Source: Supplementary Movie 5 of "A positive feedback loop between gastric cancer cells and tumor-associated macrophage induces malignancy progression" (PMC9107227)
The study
The authors examine signalling between macrophages and gastric cancer cells, including how cancer cells respond to the chemokine CXCL8 and whether the JAK/STAT1 pathway is involved.

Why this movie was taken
It is part of the cell migration tests with a STAT1 inhibitor. Human gastric cancer cells (HGC-27 or NUGC3; which one is not stated for this file) are on Matrigel-coated six-well plates. Three labelled panels: top left, control (Ctrl); top right, recombinant human CXCL8 (50 ng/ml in the paper's migration assay); bottom left, CXCL8 plus the STAT1 inhibitor fludarabine (50 µM in the paper). The bottom-right area is empty. Phase contrast, no fluorescent marker. The methods give one image every 10 min for 48 h, which fits the 289 frames. No clock or scale bar is visible.

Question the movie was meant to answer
Does CXCL8 alter the movement of gastric cancer cells, and does adding fludarabine make a difference?

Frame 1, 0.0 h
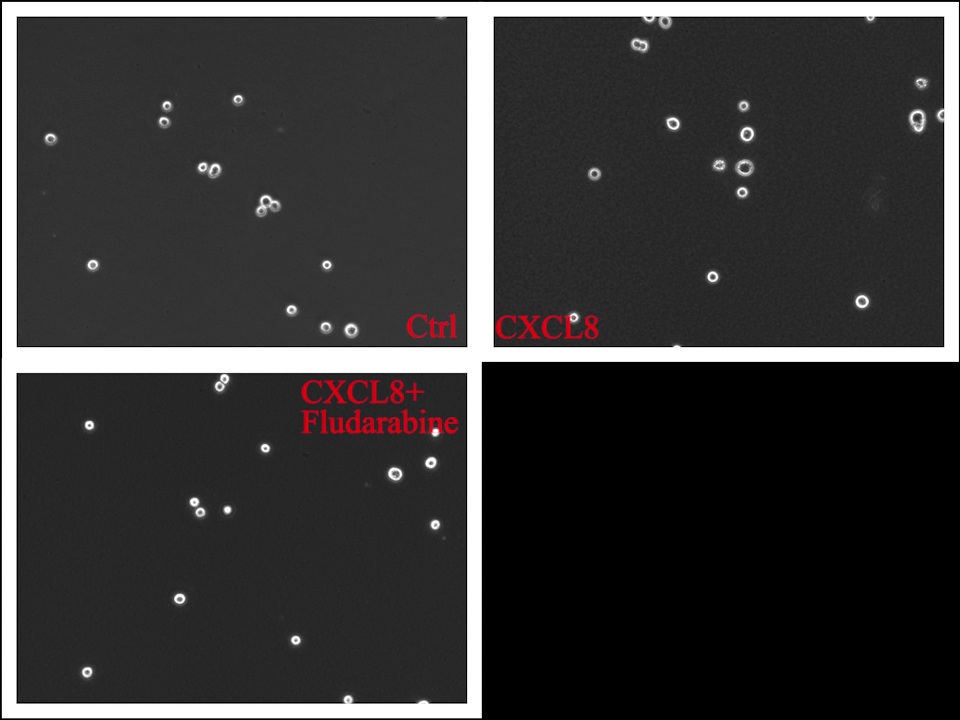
These human gastric cancer cells, sparsely seeded on Matrigel, have not yet begun to crawl. In all three panels nearly every cell is a compact ball with a bright phase halo, as expected of recently plated cells that stand tall and have little spread adhesion. Most are single, with a few pairs and one trio in the control, and I see no clear lamellipodia or tails. A few CXCL8-treated cells look larger or rougher-edged; a single frame cannot say whether that is early spreading, blebbing or variation between cells.

To migrate, such cells normally bind laminin and collagen IV in the Matrigel through integrins, push out actin-driven protrusions, and use actomyosin contraction to pull the rear forward. CXCL8 acts through the G-protein-coupled receptors CXCR1 and CXCR2, which in other cells feed into actin and adhesion signalling; the authors ask whether JAK/STAT1 is also involved. With no gradient source described, the assay probably tests speed and persistence more than directed chemotaxis.

Fludarabine lowers STAT1 activity but is also a nucleoside analogue that blocks DNA synthesis and can kill cells. Reduced movement there would therefore need to be separated from poor attachment, arrested division or death. The similar rounded start gives a usable baseline, with only about a dozen cells per field.

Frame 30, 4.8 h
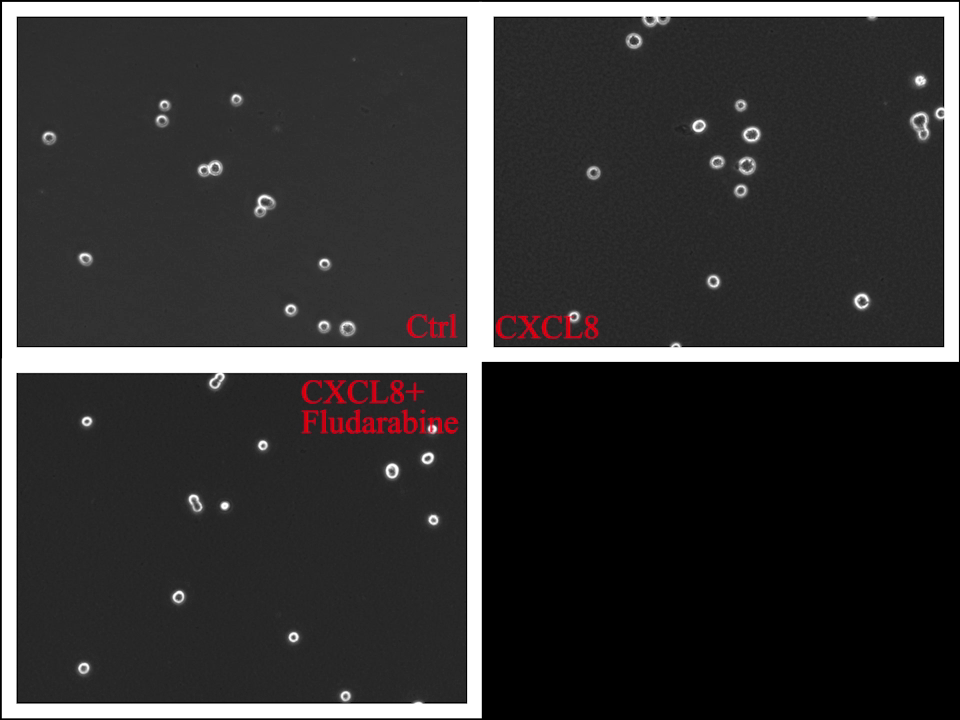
The cells are still mostly in the attachment phase: nearly all remain rounded and bright-haloed, without obvious lamellipodia, suggesting traction on the Matrigel is limited. Isolated round outlines enlarge by only about 10-25% in area in every condition, which could be slight flattening or growth. Neighbours share a small common shift in each panel, most clearly with fludarabine, so that is field drift rather than crawling.

One CXCL8-treated cell clearly travels, moving about one and a half cell diameters toward the central group and leaving a short dark trail from about 3 h. It stays round, so it may be using small or bleb-like protrusions hidden by the halo. A lone control cell also moves, by less than one diameter. One fast cell cannot establish a CXCL8 effect, nor can this interval show inhibition by fludarabine.

Contact changes occur in every condition: the control trio compacts early, a CXCL8 pair becomes one round outline late, and fludarabine-treated pairs draw together. Adhesion plus cortical tension could do this. The opposite also happens: a compact CXCL8 body near the field edge loosens at about 4 h into a larger and a smaller cell, so one outline need not mean one cell. The brightening of the cell beside it follows the arrival of a bright floating body, so it need not mean death.

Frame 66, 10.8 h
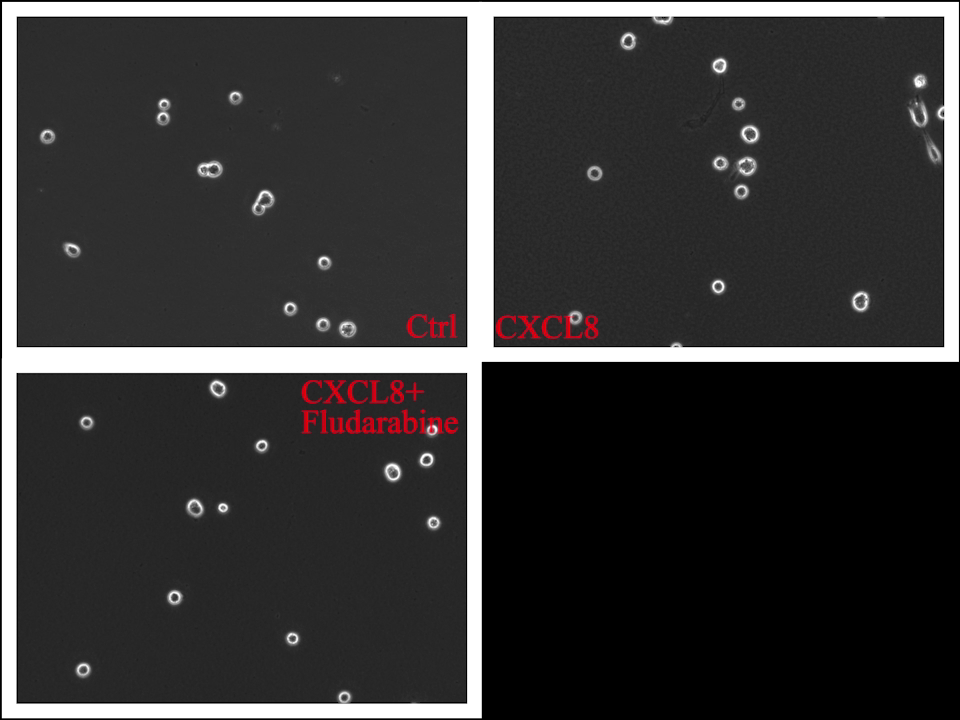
Some CXCL8-treated cells have now moved beyond simple attachment. In the pair near the field edge, both cells elongate from about 7 h, and one becomes a spindle that pulls away while a thin strand still links them. That fits actin-driven extension anchored by integrins. The large rough-edged cell in the central group puts out fine processes toward its neighbours late on.

The roaming cell travels between three and four cell diameters, roughly twice as fast after about 7 h, and turns past the group, which weakens any idea that the group attracts it. It stays round yet leaves a lasting dark track, probably remodelled Matrigel or material shed from its rear; this image cannot separate proteolysis from traction.

One control cell also elongates, mainly from about 9 h, and crawls a little under one diameter, so motility does not require added CXCL8. Fludarabine-treated cells stay round and nearly stationary, but two pairs compact into single outlines, suggesting that adhesion and cortical tension persist. The contrast fits STAT1 involvement but rests on few cells, and drug toxicity remains possible.

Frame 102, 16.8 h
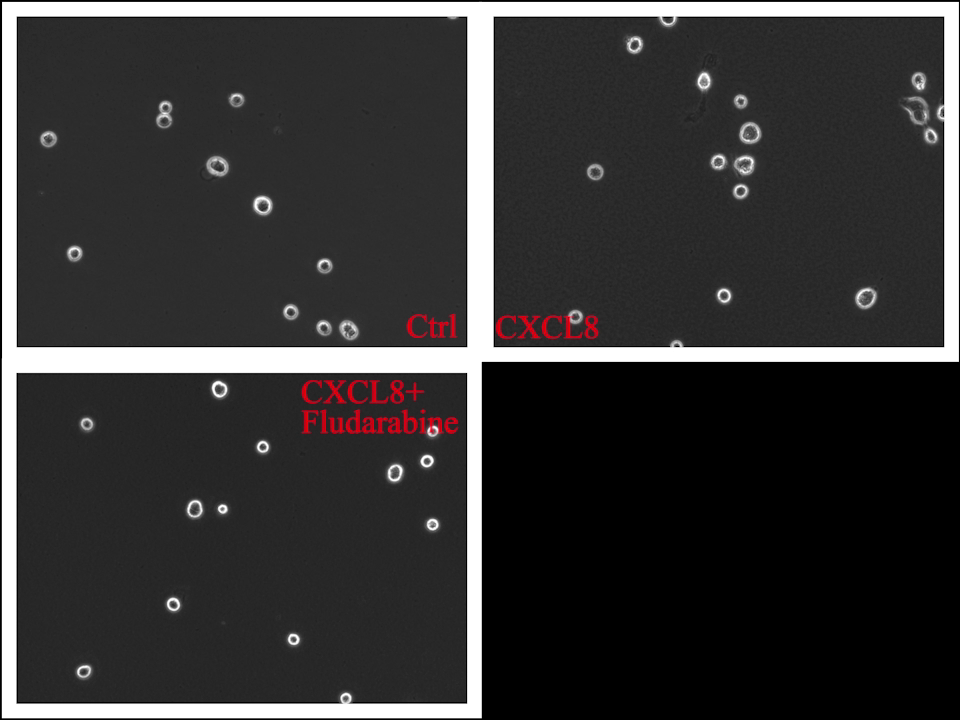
Some compact bodies now split and close up again, probably dividing without coming apart. A lone round fludarabine-treated cell pinches into two smaller spheres at 16.2 h and is back to one oval by 16.8 h. A large CXCL8-treated body away from the group shows two lobes at about 13.5 h, three at 14 h and one outline by 14.8 h, so it holds several cells. Cytokinesis followed by adhesion and cortical tension fits best, though cells shifting within a compacted group is possible for the larger one. Division would mean the drug has not fully stopped the cell cycle.

Elongation is reversible. In the CXCL8 pair near the field edge, the spindle shortens from about 12 h into a compact oval slightly nearer its partner, while the partner flattens into a curved, pointed shape. The elongated control cell rounds up again, and a control pair and the former trio each compact by about 13 h.

The roaming CXCL8 cell drifts farther from the central group, then reverses after about 14 h by some one and a half diameters. Its trail bends and shifts with it instead of staying put, so it looks like pliable material still tethered to the cell. A central neighbour slowly broadens. Other fludarabine-treated cells stay round and intact-looking.

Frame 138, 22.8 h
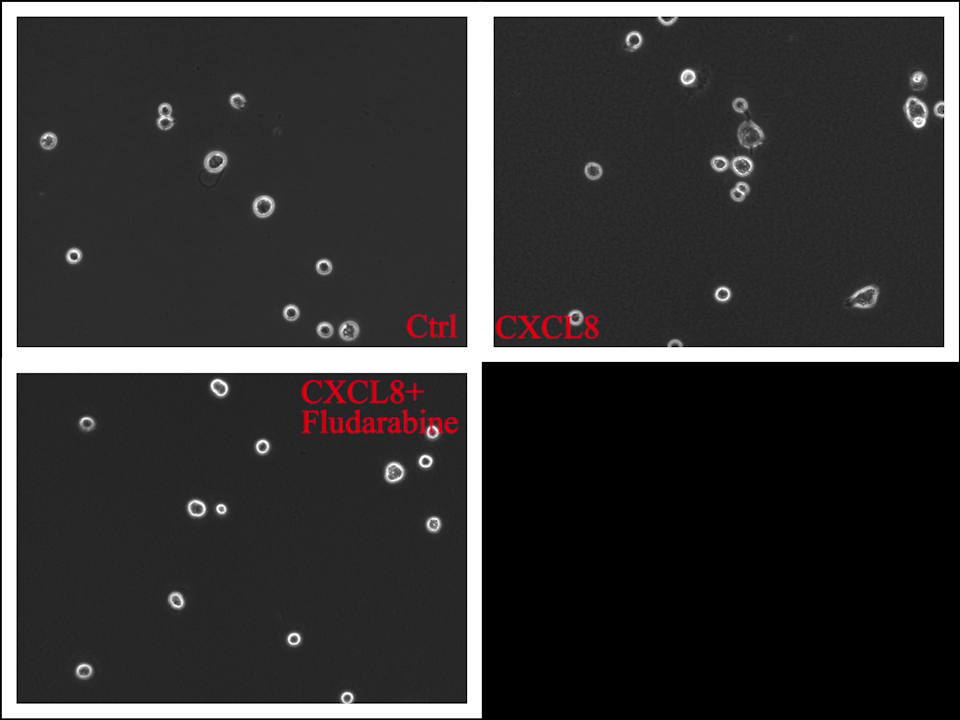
Cells in all three conditions are now probably dividing while staying stuck together. Lone round cells become doublets in the control at about 17.7 and 21.5 h and with fludarabine at 21 h, and two members of the CXCL8 central group do so at about 21.3 and 22.7 h. All but the last, still a doublet, regain one outline in roughly an hour. Sudden cleavage into two smaller lobes fits cytokinesis, with adhesion drawing the daughters together; furrow regression is less likely but not excluded without a nuclear label.

CXCL8-treated cells are also spreading more than the others, but still travel little. The large upper body of the central group flattens, its halo dimming, and extends fine processes toward neighbours. The lone large body tests a small protrusion near 20 h, rounds up, then stretches into a wedge with a thin tapered end, consistent with repeated actin protrusion before grip holds. In the edge pair, the curved cell contracts, spreads broadly, then contracts again against its partner.

The roaming cell moves less than one diameter while its trail shortens and gathers into a crumpled patch beside it by about 22-23 h. That suggests the cell pulls in pliable matrix or shed membrane, rather than following a fixed groove.

A compacted control pair rocks back and forth around a faint outline, probably a footprint. Fludarabine-treated cells do not elongate.

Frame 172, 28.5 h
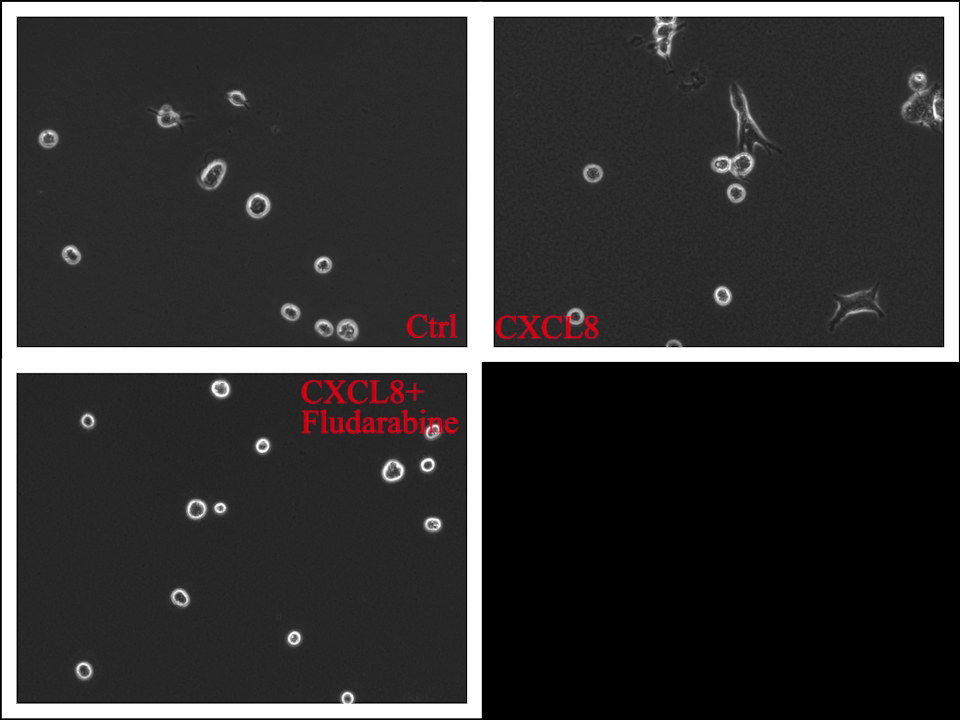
Division and spreading now proceed together with CXCL8. The roaming cell brightens and splits into a dumbbell at about 25.2 h; the daughters stay linked, elongate, and with another cell join those at the field edge between about 26.7 and 27.5 h, leaving footprints behind. Contact could reflect attraction or chance followed by adhesion. The lone wedge-shaped body, already several cells, flattens into a star with four anchored processes by about 25.7 h and hardly travels; protrusions pulling in opposite directions probably cancel out. The large central body and its small upper neighbour lengthen into one thin, end-to-end structure, with processes reaching the cells below.

Lone round cells keep forming brief doublets in every condition: with CXCL8 at 23.7 h, in controls at 24.3 and 27.5 h, and with fludarabine at 24.3 and 27.5 h. They come once per cell, cleave within a frame or two and are followed by slow enlargement, so division with re-compaction is the likeliest reading.

Control cells also start to spread late: one pair grows thin spikes from about 26.5-27.5 h and a single cell becomes a spindle, suggesting CXCL8 may hasten or enhance spreading rather than enable it. Fludarabine-treated bodies stay round while apparently dividing, so the delay in spreading is not simply a halt in growth; STAT1 involvement or milder drug stress could explain it.

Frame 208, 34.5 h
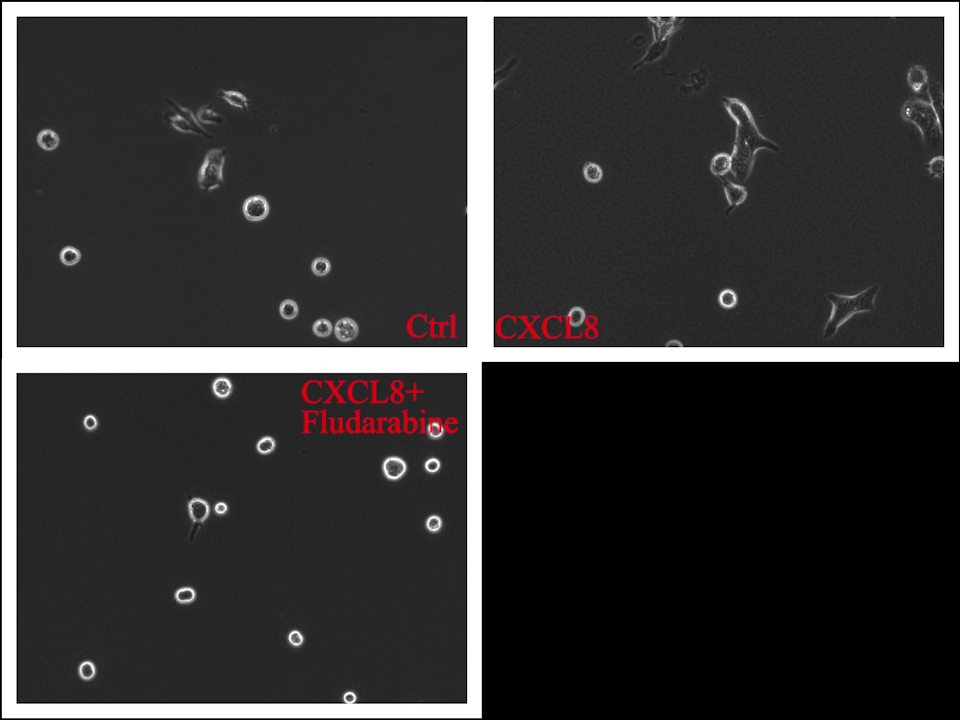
Cells without added CXCL8 are now catching up: several control cells grip the Matrigel and flatten. The spiky pair resolves into two low, overlapping spindles by 34.5 h. The large oval body retracts by about 29 h, leaving a faint footprint, then re-extends from 30.5 h and spreads, probably through renewed actin protrusion and adhesion. The single spindle rounds and splits into two equal spheres at 30.3 h; they draw together by about 31.3 h while already sending out a process, then elongate again. Probable division and spreading thus alternate, because a cell gives up much of its grip to round for mitosis.

With CXCL8, a lone round cell splits at 29.8 h and closes again within an hour. The round cell touching the large central structure loses its separate outline around 30-31 h and probably flattens against it, while the cell below sends out processes late. The star-shaped body narrows and re-spreads, reducing its main anchors to about three with little travel.

One fludarabine-treated body, formed from a compacted pair, puts out thin processes from about 30 h, clear by 31 h, and keeps them, becoming teardrop-shaped. Protrusion is thus delayed or rare here rather than abolished, leaving partial STAT1 dependence and drug stress both possible.

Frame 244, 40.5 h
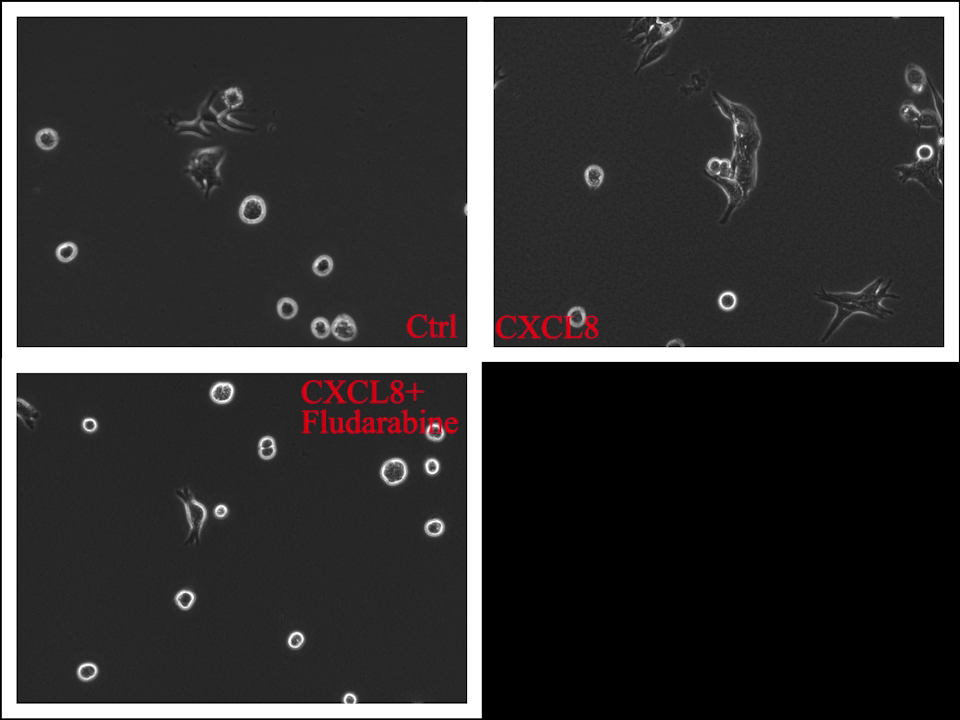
Spread groups now round up, divide and flatten again. The CXCL8 star pulls in at 35.5-36.5 h: bright round compartments appear inside, at least two spheres separate, and the group re-spreads by 37.5 h with several branched tips and little travel. Mitotic rounding and probable division of a member explain this better than contraction alone. In the control, one spindle of the spiky pair becomes a bright sphere at 36.3 h, splits at 36.8 h and flattens by 37.5 h, so the cluster gains branches. The round cell against the CXCL8 central structure becomes two small spheres by about 40 h, probably daughters.

The fludarabine-treated teardrop body adds processes at its opposite end from about 35 h, clear by 36 h, and flattens into a bipolar spindle by 40.5 h, while another elongated cell enters at the field edge from about 38.5 h. This weakens a complete block by STAT1 inhibition; delay, partial inhibition or variable drug stress all fit. Most neighbours remain round, but not idle: the oval that split at 24.3 h shows two clear compartments with a midline, so it holds at least two cells, and another gains a third lobe at about 38.3 h.

The central CXCL8 structure loses its side spike and broadens into a crescent, suggesting redistributed adhesion. The large control body fans out. CXCL8's advantage looks increasingly like one of timing or extent.

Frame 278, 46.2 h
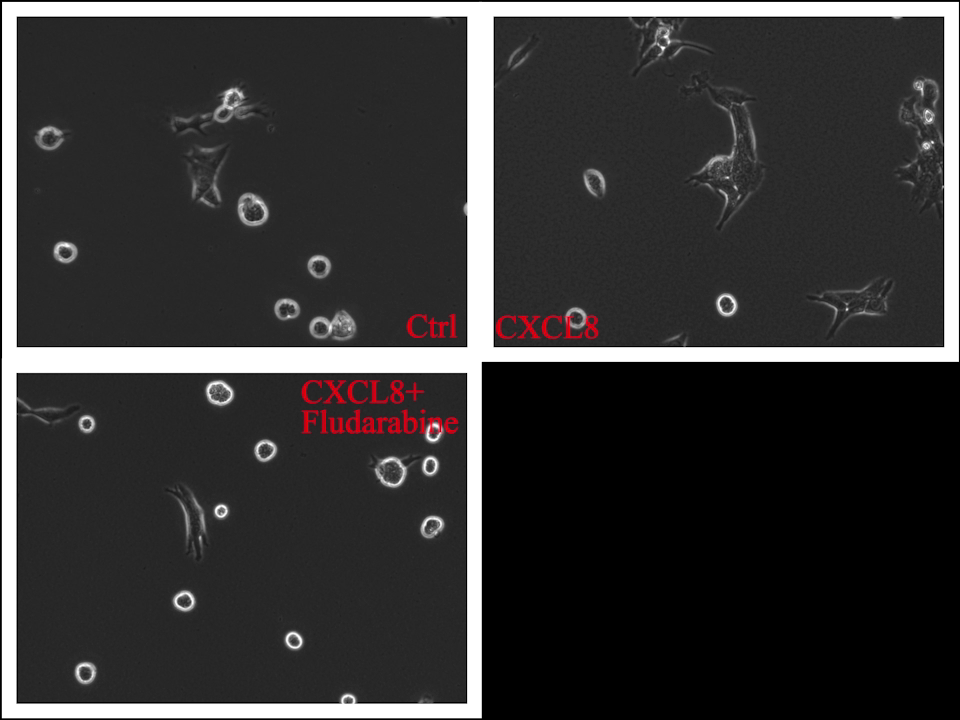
Round bodies in all three conditions are still being recruited into spreading, and many are by now groups of cells. A lone control body that formed a doublet a day earlier opens into three or four lobes at 45.2 h and is closing again by 46 h, as expected if both daughters divide and re-compact. A fludarabine oval loses its midline by about 42 h, then buds a third lobe at 43.5 h. Such second rounds strengthen division over furrow regression and show that the drug leaves growth largely running.

With fludarabine, a large round body puts out processes on opposite sides from about 45 h. The bipolar spindle shortens at 42-42.5 h as a round bulge at its side briefly becomes two-lobed, probably a member dividing, then extends beyond its earlier length. The edge cell lengthens into the field. Actin protrusion and grip remain available despite STAT1 inhibition, though most treated neighbours stay round.

With CXCL8, the small spheres against the crescent merge into a low dome by 41 h, bright compartments appear and vanish in the cell below at 41.5-42.2 h, and spiky processes then anchor beside it while the crescent's upper arm thins, suggesting tension between adhesion sites. The star withdraws one arm, then regrows it. In the edge group two bright spheres stand together at 43.0-43.5 h and flatten by about 44 h.

A round control body grows two short side processes. Spreading still outpaces travel.

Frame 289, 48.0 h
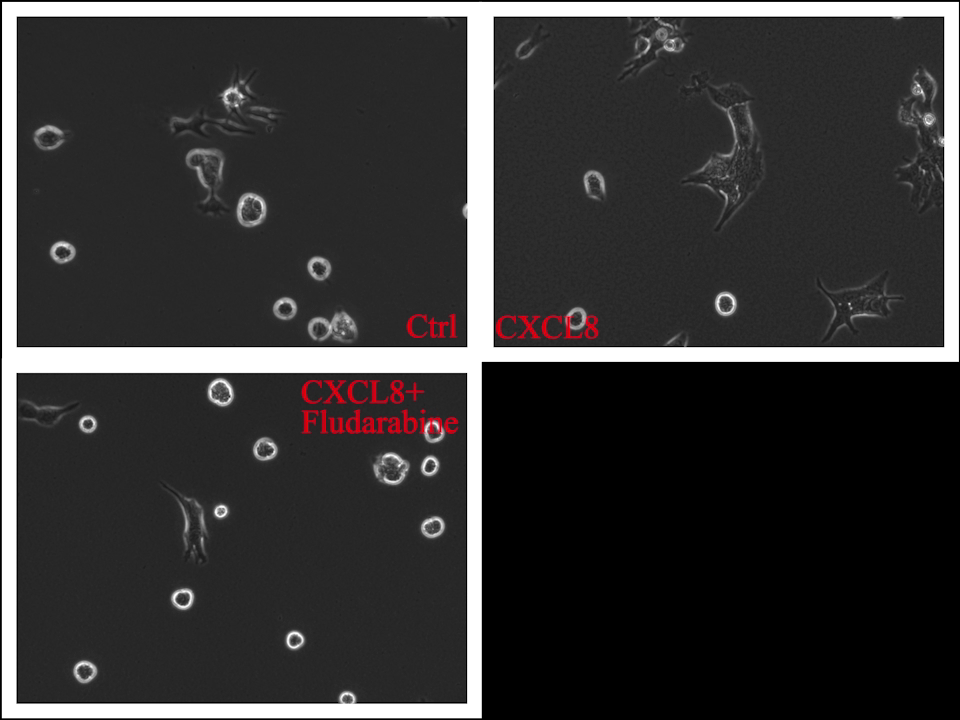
Protrusion, contraction and probable division continue to the end, so bodies reshape and enlarge more than they travel. In the CXCL8 group at the field edge, two cells, one a long spindle moments before, round into bright spheres at 47.0 h and split at about 47.5-47.8 h. A cell in the control cluster rounds brightly at 46.3 h, looks double at 46.5 h and has flattened among the spindles by 47.0 h. Rounding for mitosis thus interrupts spreading with and without added CXCL8.

The large control body's ragged lower tip rounds into a small sphere at 46.3-47.0 h, then flattens into a ragged foot from 47.3 h while the opposite end rounds up. The sphere lasts far longer than a typical bleb and a boundary sets it off, so it is probably a small member cell that let go and re-spread.

With CXCL8, the star shortens one arm and extends another, the dome against the crescent flattens, and a lone spindle contracts.

With fludarabine, the large round body, now visibly lobed and so probably several cells, draws its long processes back to broad skirts by 48 h, while the spindle grows a long thin extension. Bodies that stayed round have about tripled in outline area since the start in control and CXCL8, and grown roughly two- to nearly fourfold with fludarabine. Overall, these few cells suggest earlier, wider spreading with CXCL8 and less with fludarabine; STAT1 dependence and drug stress remain unresolved.

